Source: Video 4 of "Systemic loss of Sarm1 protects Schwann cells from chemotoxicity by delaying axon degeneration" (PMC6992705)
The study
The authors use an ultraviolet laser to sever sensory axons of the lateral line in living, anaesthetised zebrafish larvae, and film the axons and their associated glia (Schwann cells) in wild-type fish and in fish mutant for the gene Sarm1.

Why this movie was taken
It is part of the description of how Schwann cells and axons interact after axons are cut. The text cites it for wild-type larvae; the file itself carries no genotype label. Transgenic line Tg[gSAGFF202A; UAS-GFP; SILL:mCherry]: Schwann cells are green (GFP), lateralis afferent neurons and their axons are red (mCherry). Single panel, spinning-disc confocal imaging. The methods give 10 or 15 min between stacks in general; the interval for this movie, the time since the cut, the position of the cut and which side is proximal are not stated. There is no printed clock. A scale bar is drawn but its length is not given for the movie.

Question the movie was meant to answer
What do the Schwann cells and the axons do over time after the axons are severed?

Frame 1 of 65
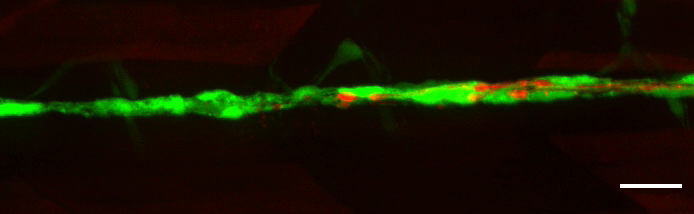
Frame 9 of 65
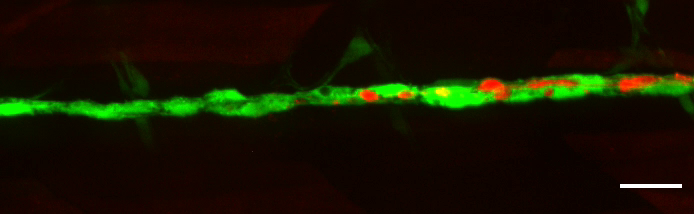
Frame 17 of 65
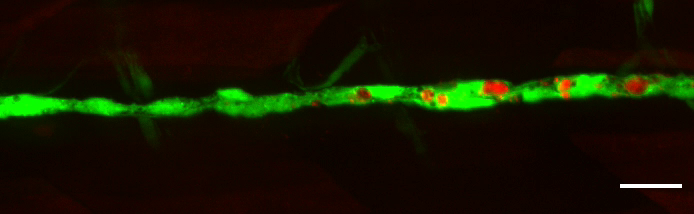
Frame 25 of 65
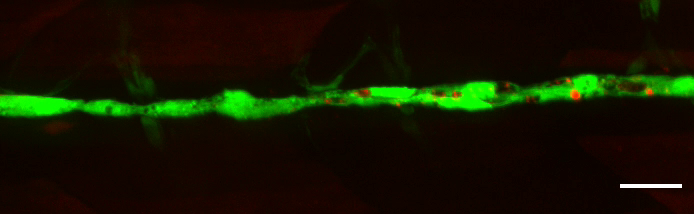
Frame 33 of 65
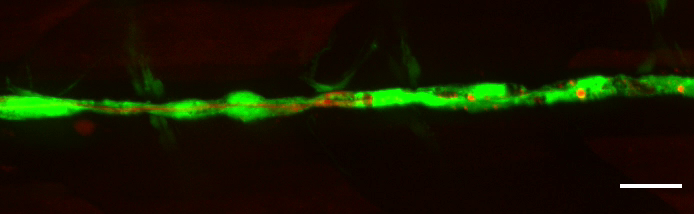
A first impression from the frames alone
Axon fragments lose mCherry abruptly while their Schwann-lined pockets keep their size. Seen: the largest mass is bright at frame 17 and an almost empty, GFP-rimmed pocket with specks at frame 19 (notes place the change at 17-18). The headmost body also dims abruptly at 15-16, while nearby bodies stay bright. Known: mCherry resists acid and proteolysis fairly well. Inference: the fragment membrane ruptures inside a Schwann cell pocket and releases soluble contents before digestion, so loss of cytosolic label would overstate clearance.

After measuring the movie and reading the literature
Some cut axon fragments empty abruptly inside sheath
In one film of a cut fish nerve, two of five tracked axon pieces lost over half of their red filling between one frame and the next while a dark space lined by glia stayed where each had been; why the red vanished was not tested.

The cause of the emptying cannot be tested with these films: there is no membrane, permeability or acidity marker, the interval is 10 or 15 minutes at best knowledge, and no other movie gives a clean repeat. What follows separates what is seen from what is inferred.

Seen. After a nerve is cut, the stranded axon breaks into pieces. I tracked five. The largest held a steady red signal for seven frames, then lost 77% in one interval (17 to 18). The headmost lost 55% between frames 15 and 16. A third faded over three intervals. A fourth dropped by 46% without a clear pocket. A fifth stayed bright to about frame 40-44 while shrinking. So the first reader's full description holds for two of five pieces. In both, a dark space in the green Schwann layer remained, although its measured area varied: 606 to 835 to 697 pixels for the largest, and 348 to 328 to 186 for the headmost. Muscle and background red stayed flat, and no bright body appeared outside the nerve.

Inferred. The likeliest reading is that the membrane failed and soluble red protein escaped, leaving grains behind. Cultured axons do this: swellings hold their label, and leaky fragments have no visible label; spheroids rupture and release contents. Membrane failure has also been suggested in zebrafish. The part left as new is seeing two such events in a living nerve with the glia-lined space still standing.

Several results count against this reading. One piece fades gradually, and the headmost keeps 45% and then declines slowly; both suit digestion. No spill was detected around either piece, though the thin ring I measured would miss material spread widely. The similar loss in Movie 5 is gradual. In Movie 6 a bright mass appears beside the nerve within one frame, so removal by an unlabelled phagocyte is possible in this material.

The first reader's mechanism also needs a change: a piece that fills its pocket would not go dark by bursting inside a sealed space of the same size. Its contents must leave or be destroyed. I cannot tell which.

I withdraw my earlier suggestion that size decides a piece's fate, since the headmost emptied piece was no larger than the one that stayed bright.

The source paper uses this movie for engulfment and intracellular degradation, with stills hours apart. Emptying is not described in what I read. A related 2015 paper was not opened. The practical caution is modest: in some pieces, loss of a soluble label may run ahead of clearance.

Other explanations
1. Fast digestion or quenching in a Schwann phagolysosome, about 27%. For: the paper describes engulfment and intracellular degradation; C's graded loss, A's slow tail and the lack of spill fit it. Against: B's 77% loss in one interval after a flat baseline; D stays bright.
2. Removal by an unlabelled phagocyte, about 12%. For: in Movie 6 a bright mass appears beside the nerve between frames 16 and 17; Movie 3 has red bodies outside the nerve with no macrophage green. Against: no such body outside the nerve here; A's remnant stays and C fades in place. For B, exit beyond the imaged depth is not excluded.
3. Break-up into small pieces as the sole cause, about 5%. Grains remain, but total red right of x=330 falls 369 -> 166 over frames 15-19.
4. Lamp, bleaching, display or repeated frames, about 1%. A local depth shift of one body is covered under 2.

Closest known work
Nearest opened: PMC8612704 (eLife 2021, passages). Cultured mouse axons: swellings keep GFP and exclude 3 kDa dextran; later, dextran-positive fragments have no visible GFP. Same: abrupt-type loss of a cytosolic label tied to membrane failure. Differs: culture, permeability measured. What is left as new: 2 bodies in a living nerve where the label drops in one interval and the glia-lined space remains visible.
PMC7508847 (Sci Rep 2020, passages): spheroids on injured axons in culture rupture and release contents before degeneration. Differs: culture, earlier stage.
PMC4109997 (PLoS One 2014, passages): zebrafish sensory axons under metronidazole become diffuse, 'presumably due to loss of membrane integrity and subsequent engulfment'. Differs: chemical ablation; no timing per pocket in the passages read.
PMC4457030 (Dis Model Mech 2015): not opened, opening of abstract only. Schwann cells and severed sensory axons in zebrafish; may hold the same observation, so novelty is not settled.
PMC10227080: not opened; glial phagosome maturation in Drosophila.

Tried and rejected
Rejected: lamp change, bleaching, duplicate frames; a bright body carried sideways out of the nerve.
Withdrawn: sorting by size, because A (226 px) is no larger than D (222-282 px); C's pocket area, because the threshold fails there.
Inconclusive: spill into Schwann cytoplasm. Ring red is 18.0, 20.1, 21.4 around B (frames 17-19; earlier range 17.6-26.2) and 26.2 -> 24.1 around A. A thin ring would miss material spread along a long cell or out of the nerve. Movie 5 upper strand: bright pixels 469, 364, 254, 128, 99 over frames 4-8, a gradual fall in a fixed region with a drifting nerve; this is against a one-step loss there. Movie 3 (no Schwann cells) was sampled too coarsely.

